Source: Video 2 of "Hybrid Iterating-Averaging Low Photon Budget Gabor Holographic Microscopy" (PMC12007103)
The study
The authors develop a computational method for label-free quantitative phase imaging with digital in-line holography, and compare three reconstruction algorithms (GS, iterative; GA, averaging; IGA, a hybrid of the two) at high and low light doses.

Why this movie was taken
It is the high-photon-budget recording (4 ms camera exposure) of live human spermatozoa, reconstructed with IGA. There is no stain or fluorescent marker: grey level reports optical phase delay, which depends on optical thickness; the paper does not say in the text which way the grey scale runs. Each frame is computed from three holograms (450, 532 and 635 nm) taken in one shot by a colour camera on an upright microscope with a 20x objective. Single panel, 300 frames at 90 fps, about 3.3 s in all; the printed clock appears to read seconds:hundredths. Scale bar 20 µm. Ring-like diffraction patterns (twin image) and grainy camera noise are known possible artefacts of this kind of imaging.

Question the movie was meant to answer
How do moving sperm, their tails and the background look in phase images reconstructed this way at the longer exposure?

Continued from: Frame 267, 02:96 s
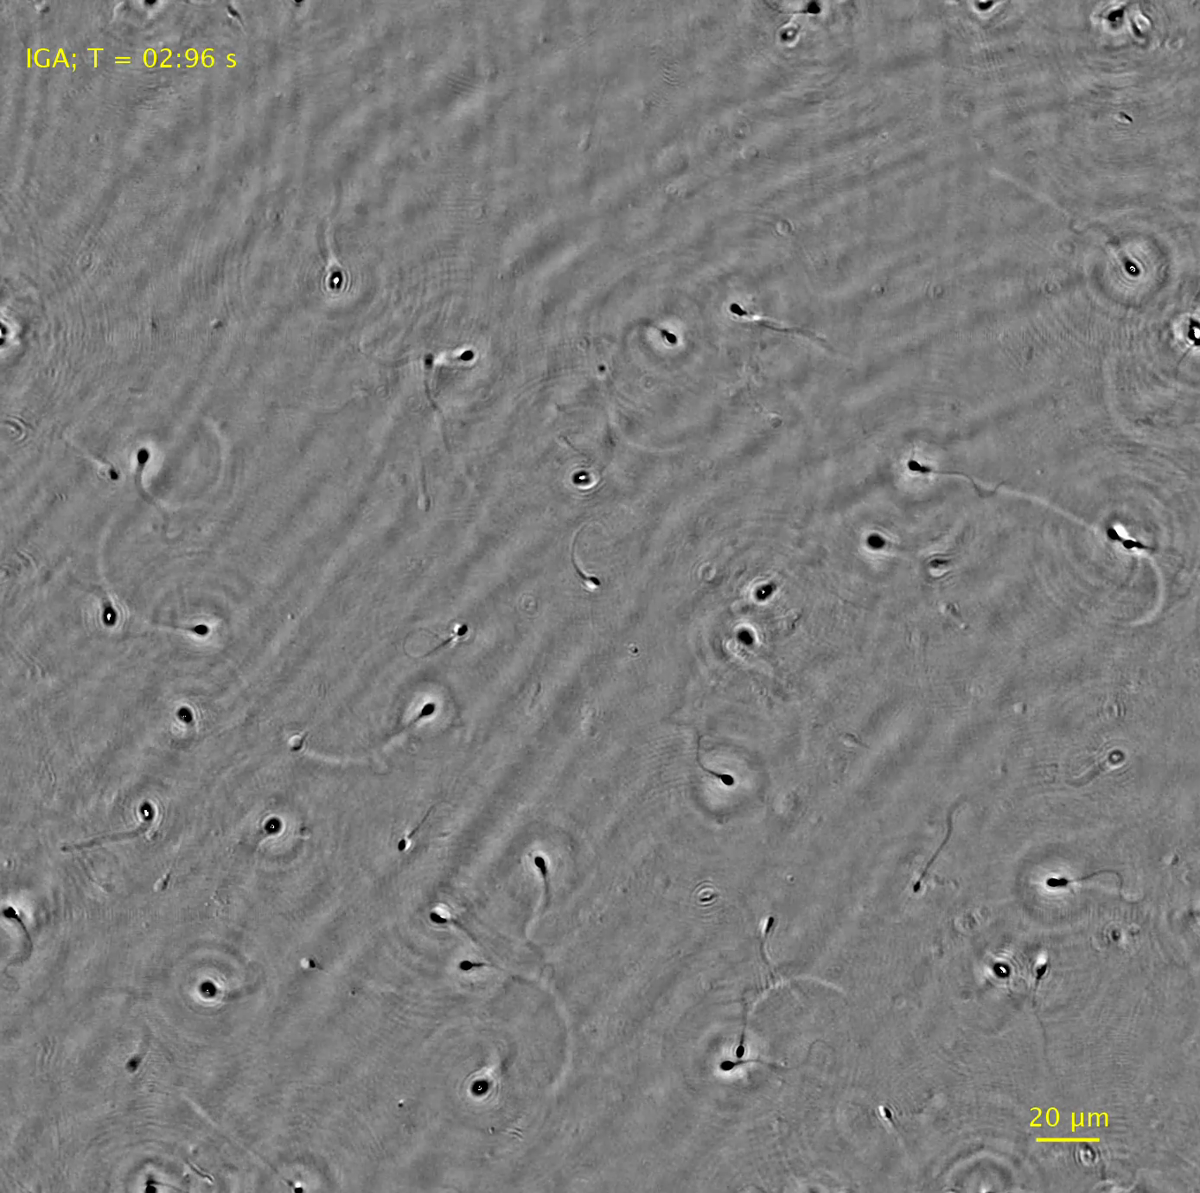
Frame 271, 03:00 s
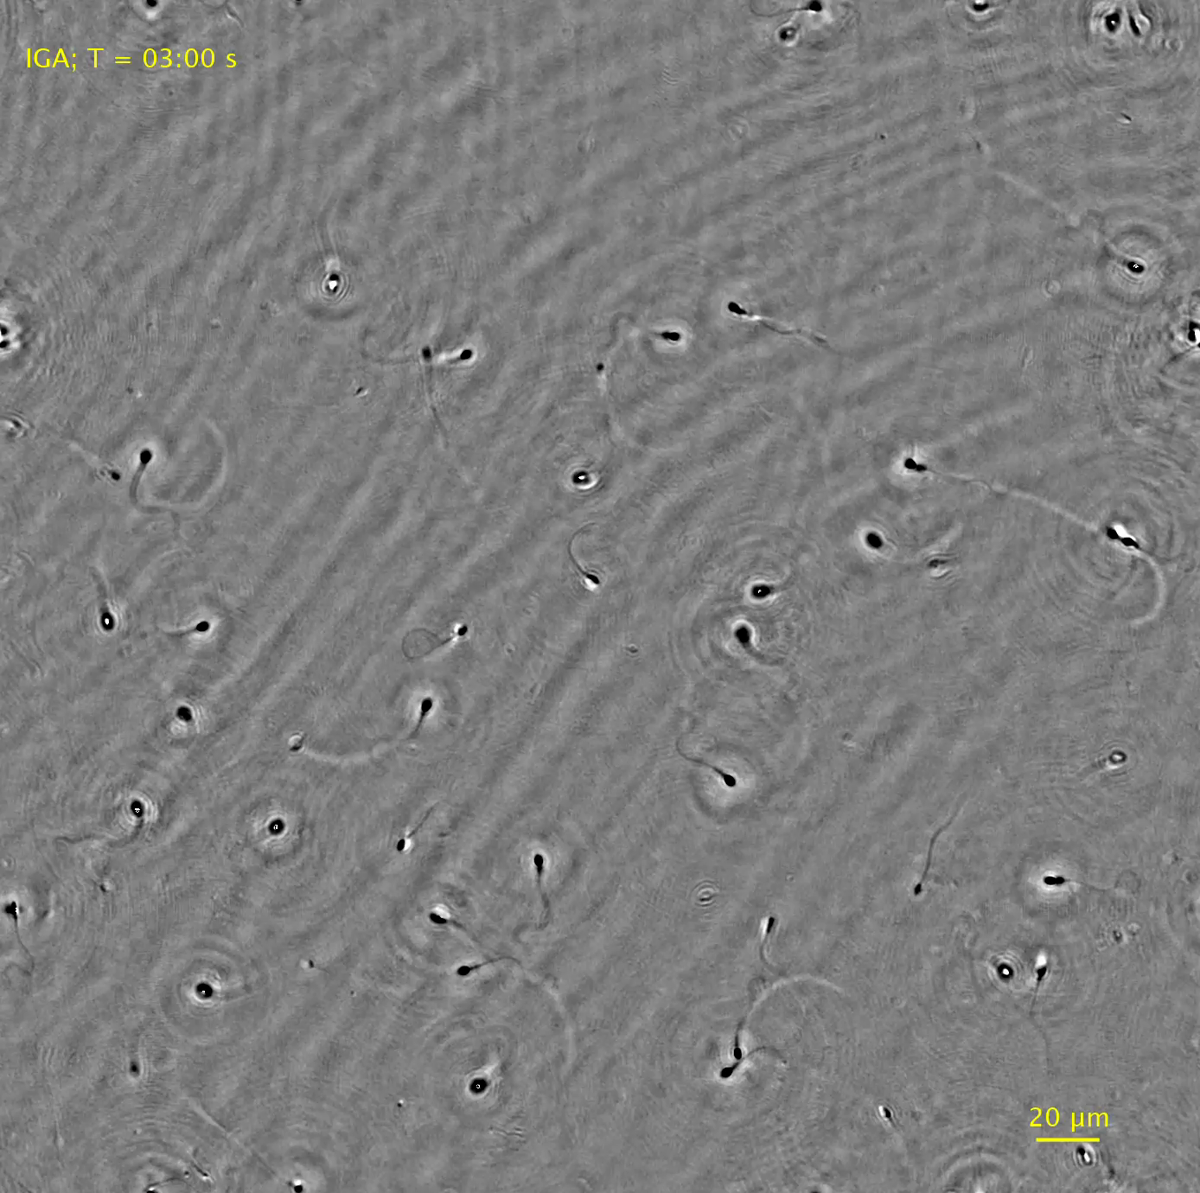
The free swimmers are again caught within a beat: over about 0.04 s, heads yaw while most advance only about 1-2 µm. The sperm above the C-shaped cell moves about 1 µm, yet its head swings about 30° anticlockwise, from downward-right back to nearly rightward. Its tip downward-right at 2.96 s was therefore mostly recoil; its clockwise bias rests on the longer curved track.

In the sperm to the lower right of the C-shaped cell, the flagellum straightens behind the head as the bend shifts farther along it, consistent with dynein-driven waves moving tipward. At the lower right, the leftward swimmer's head swings to downward-left while it advances little; it still lies close to the sperm it crossed, but its flagellum keeps beating, showing no sign of entanglement.

The C-shaped cell stays near the curved end of its regular beat, and the looped cell's slow cycle shows no clear progress over so short a step.

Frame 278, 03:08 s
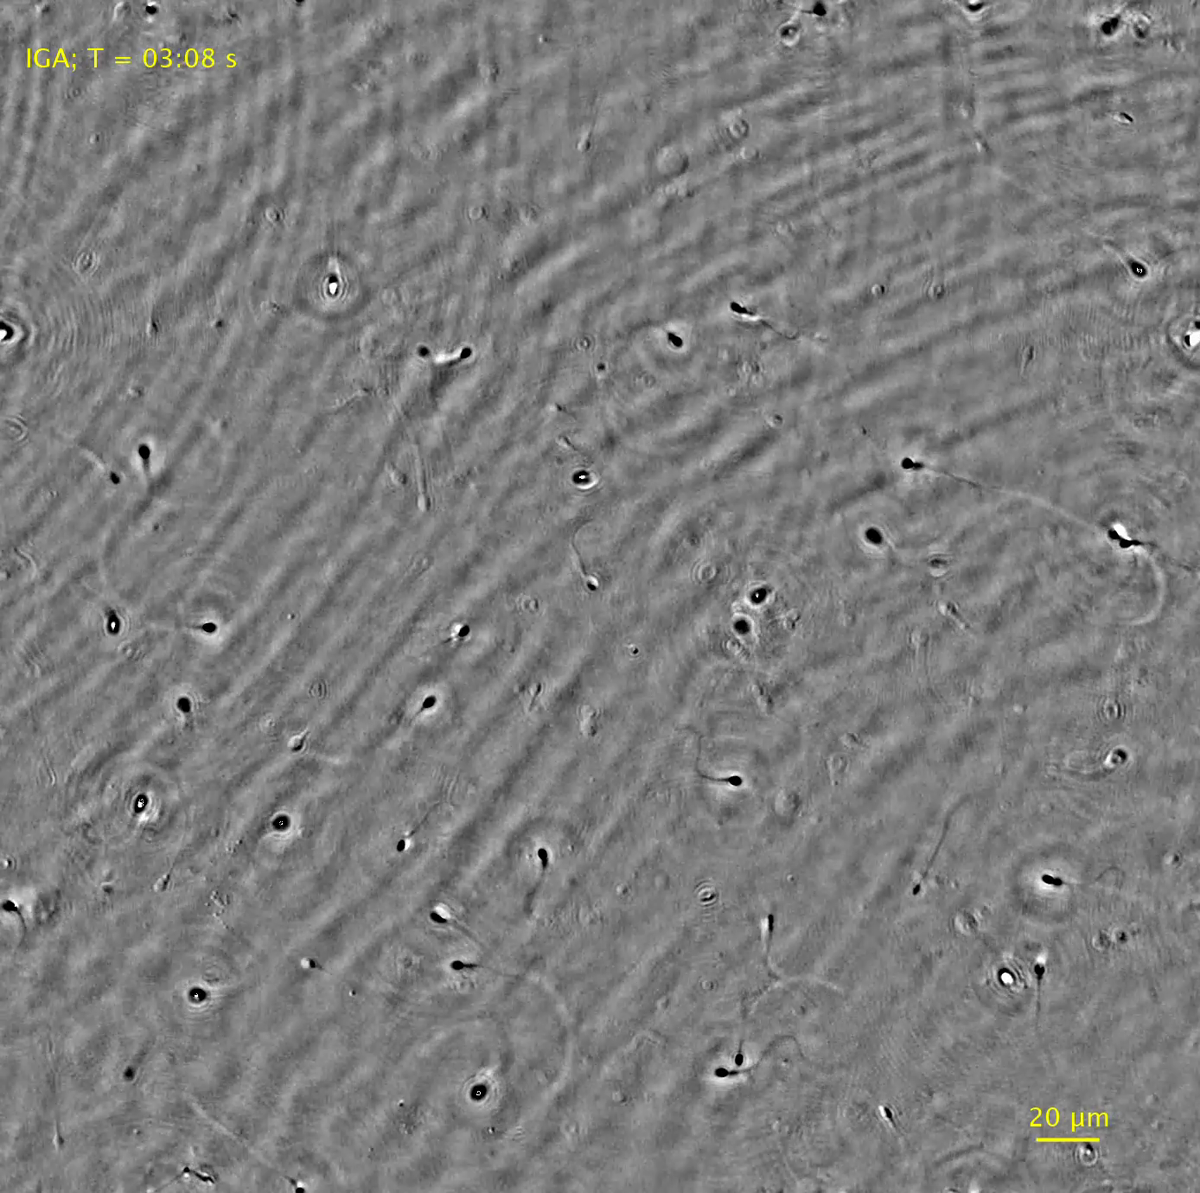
Over 0.08 s, close to a full beat at the earlier 9-10 Hz estimate, most free swimmers advance only about 1-3 µm while their heads yaw strongly. The sperm above the C-shaped cell returns from rightward to downward-right; having pointed that way at 2.96 s, it suggests a cycle of roughly 0.12 s (about 8 Hz), supporting the recoil reading. Its lower-right neighbour swings anticlockwise from downward-right to rightward as a sharp bend stands out along its flagellum, consistent with a strong dynein-driven bend turning the head.

The C-shaped cell's flagellum passes from curved to nearly straight near its fixed head, half a cycle of its roughly 6 Hz beat. To its right, two broad-headed swimmers draw closer, from about 15 to 12 µm apart. At the lower right, the leftward swimmer's head swings from downward-left to leftward, and it still beats freely beside its neighbour.

The pale arcs fade abruptly around 3.07 s as bands and rings strengthen, while swimming continues; this favours residues of background removal over material trails.

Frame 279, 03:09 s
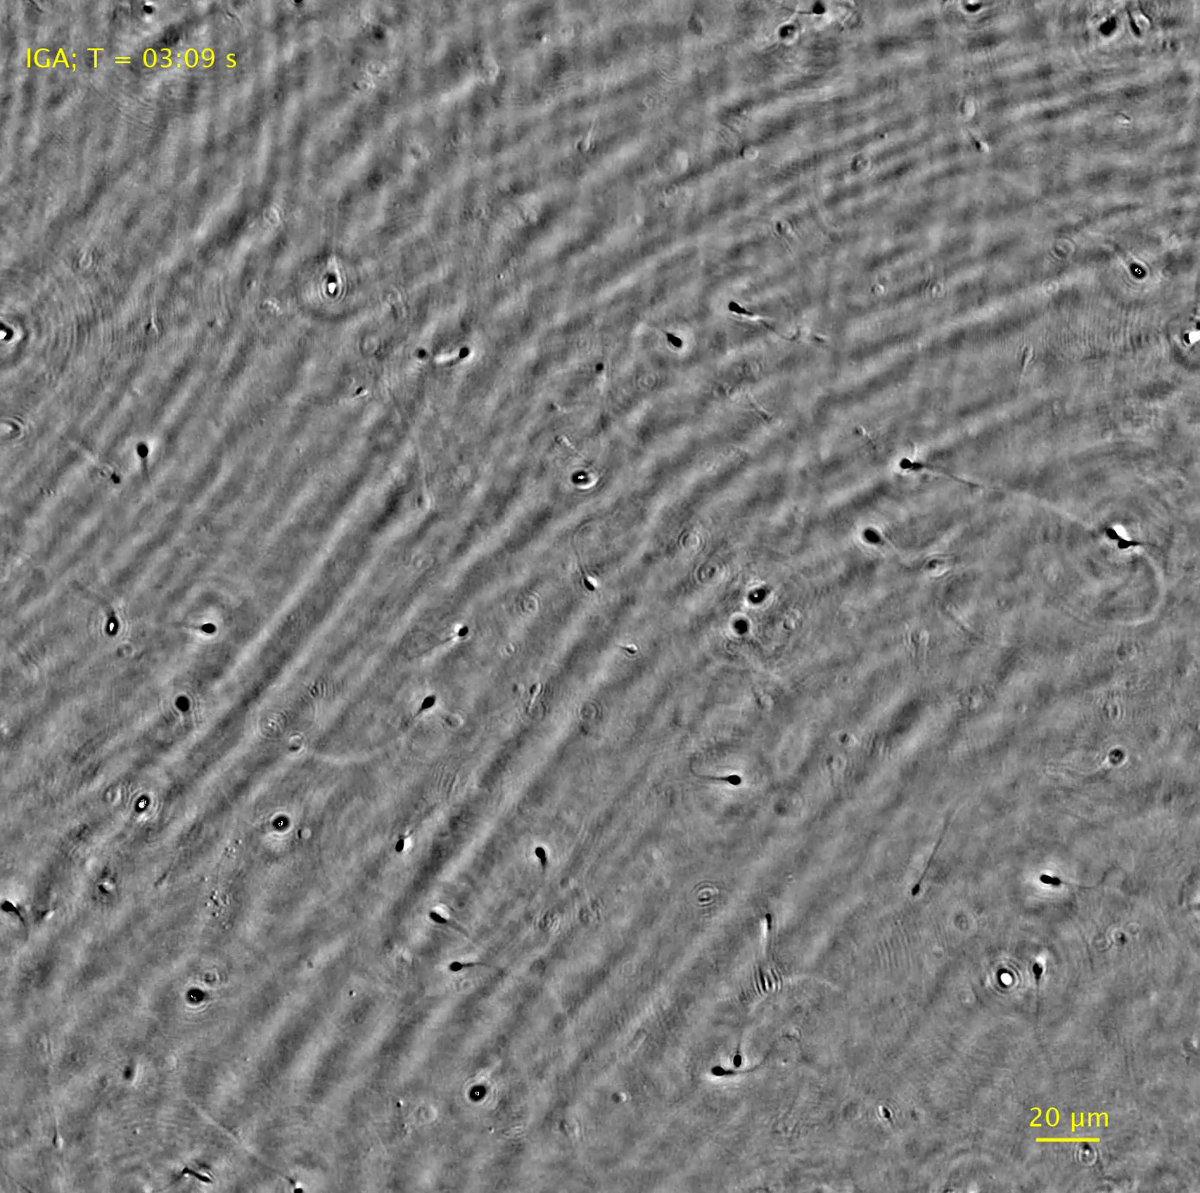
The sperm are essentially frozen here: 0.01 s is only about a tenth of a beat at the earlier 8-10 Hz estimate. At 20-30 µm/s a swimmer should advance about 0.3 µm, and most heads shift by less than 1 µm. Several stuck cells make a similar small shift, so it cannot be counted as propulsion.

What changes is how well the flagella can be followed. The sperm to the lower right of the C-shaped cell keeps its rightward heading and the bend behind its head, but its distal flagellum largely drops from view, as does the tail of another sperm near the lower centre, and one faint sperm at the lower left almost vanishes. Such abrupt losses, as background bands strengthen, are probably weak phase signals being swamped. Near its head, the C-shaped cell's flagellum is still traceable and nearly straight, as it was one frame before, so it is simply in the straight phase of its beat.

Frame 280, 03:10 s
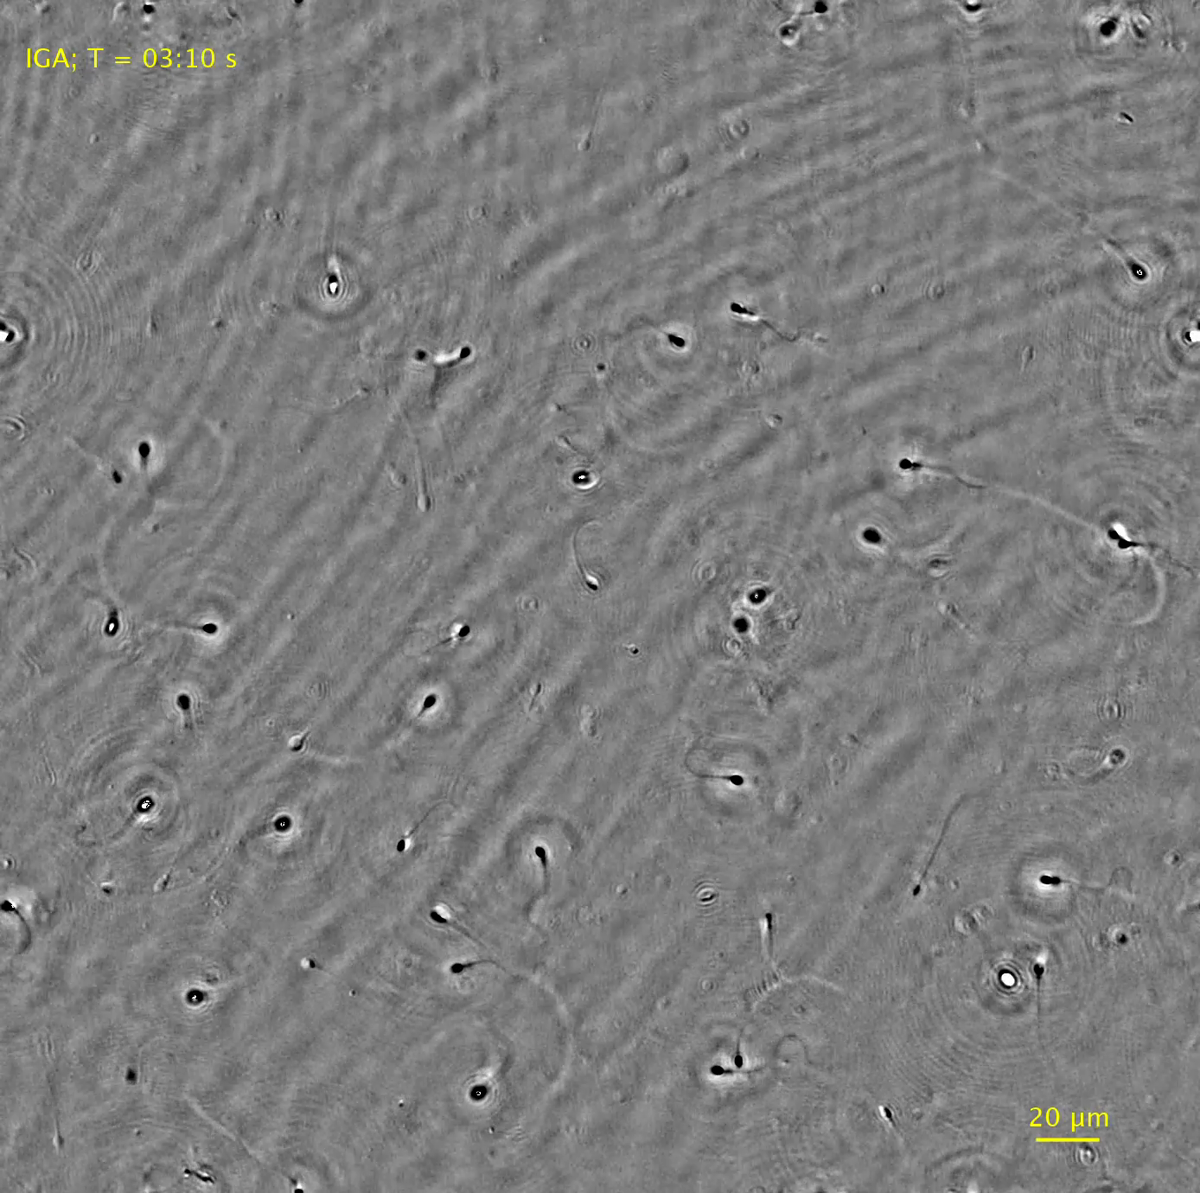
The sperm have had almost no time to move: 0.01 s is about a tenth of a beat, and swimmers' heads shift by less than 1 µm, no more than some stuck cells do. Propulsion cannot be judged over this step.

As the background bands weaken, flagella that had faded return in place. The sperm to the lower right of the C-shaped cell still heads rightward, and its distal flagellum reappears, hooking back over the part nearer the head. The lower-centre sperm regains its tail, and the faint cell at the lower left is visible again. Axonemes cannot vanish and regrow this fast, so fluctuating background had swamped these thin, weakly phase-delaying flagella, while the dense heads stayed detectable.

The C-shaped cell's flagellum is only just beginning to curve again near its almost fixed head, as the next stroke of its steady beat would require; its straightness over the past few frames was real bending, not signal loss. Some pale arcs also return, which a material trail could hardly do.

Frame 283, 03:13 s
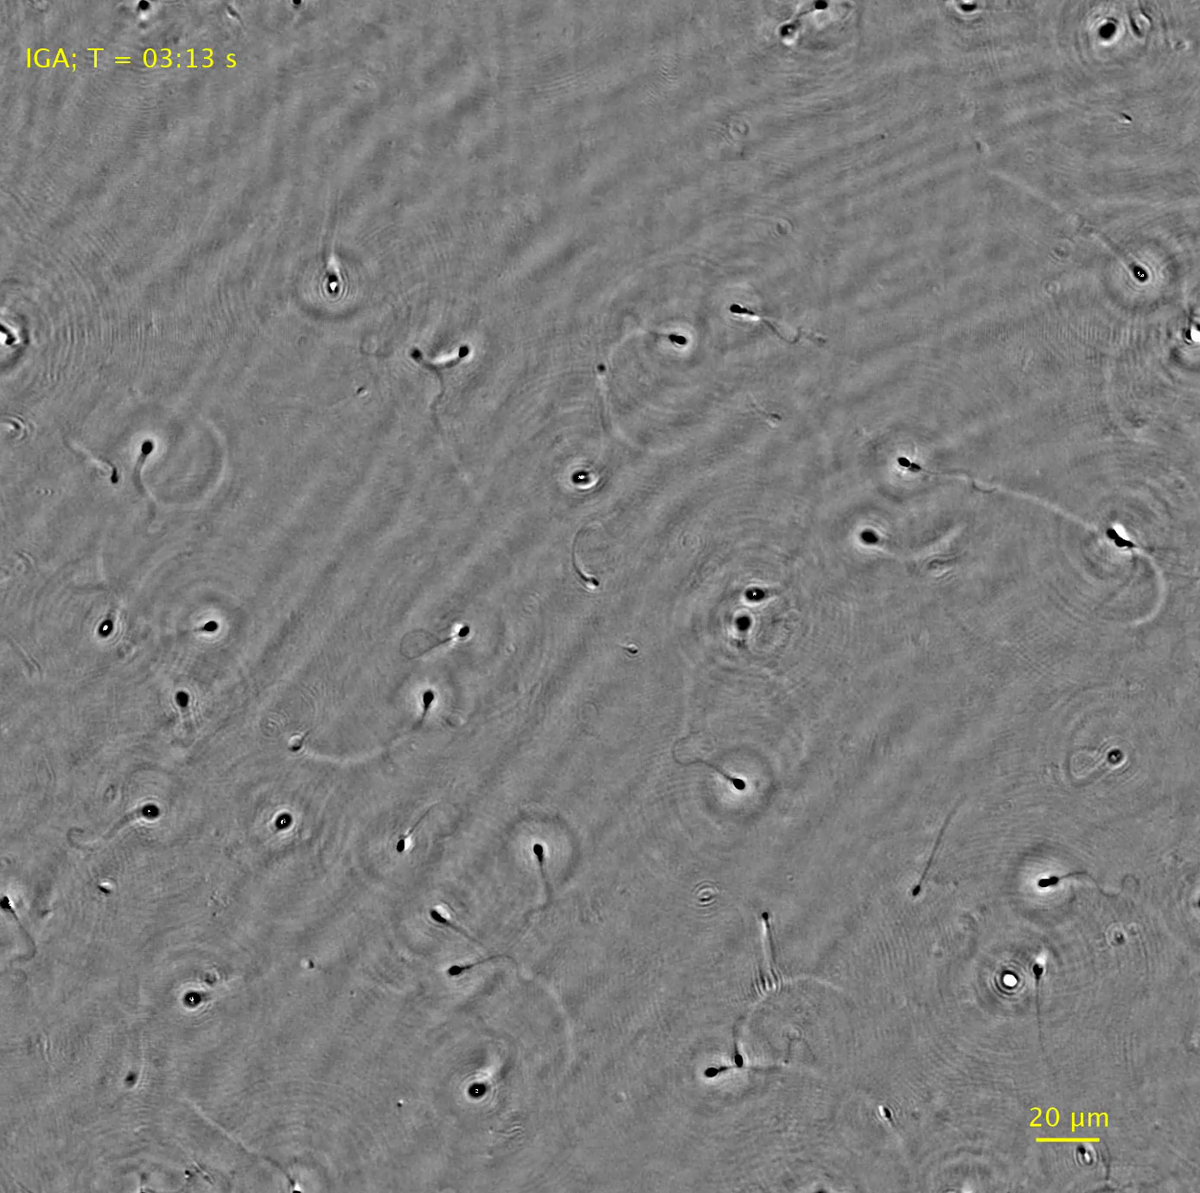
The free swimmers go through part of a beat, with heads yawing more than they advance. The sperm to the lower right of the C-shaped cell swings clockwise from rightward to downward-right while its head moves only about 1.5 µm. Its flagellum is now straighter behind the head, with the hook farther toward the tip, as expected if dynein-driven bending travels tipward and the head recoils. The sperm above the C-shaped cell swings the other way, from downward-right toward rightward, so their beats remain independent.

At the lower left, a swimmer moves about 2-3 µm as its bright-centred head becomes darker and points rightward, exposing a distal hook; rolling is likely, though reconstruction could contribute. The C-shaped cell's flagellum goes from nearly straight to strongly curved near its fixed head, the return stroke of its beat.

Faint straight-tailed forms fade and reappear in the same places as the background bands fluctuate; some may be motionless sperm normally removed by background subtraction.

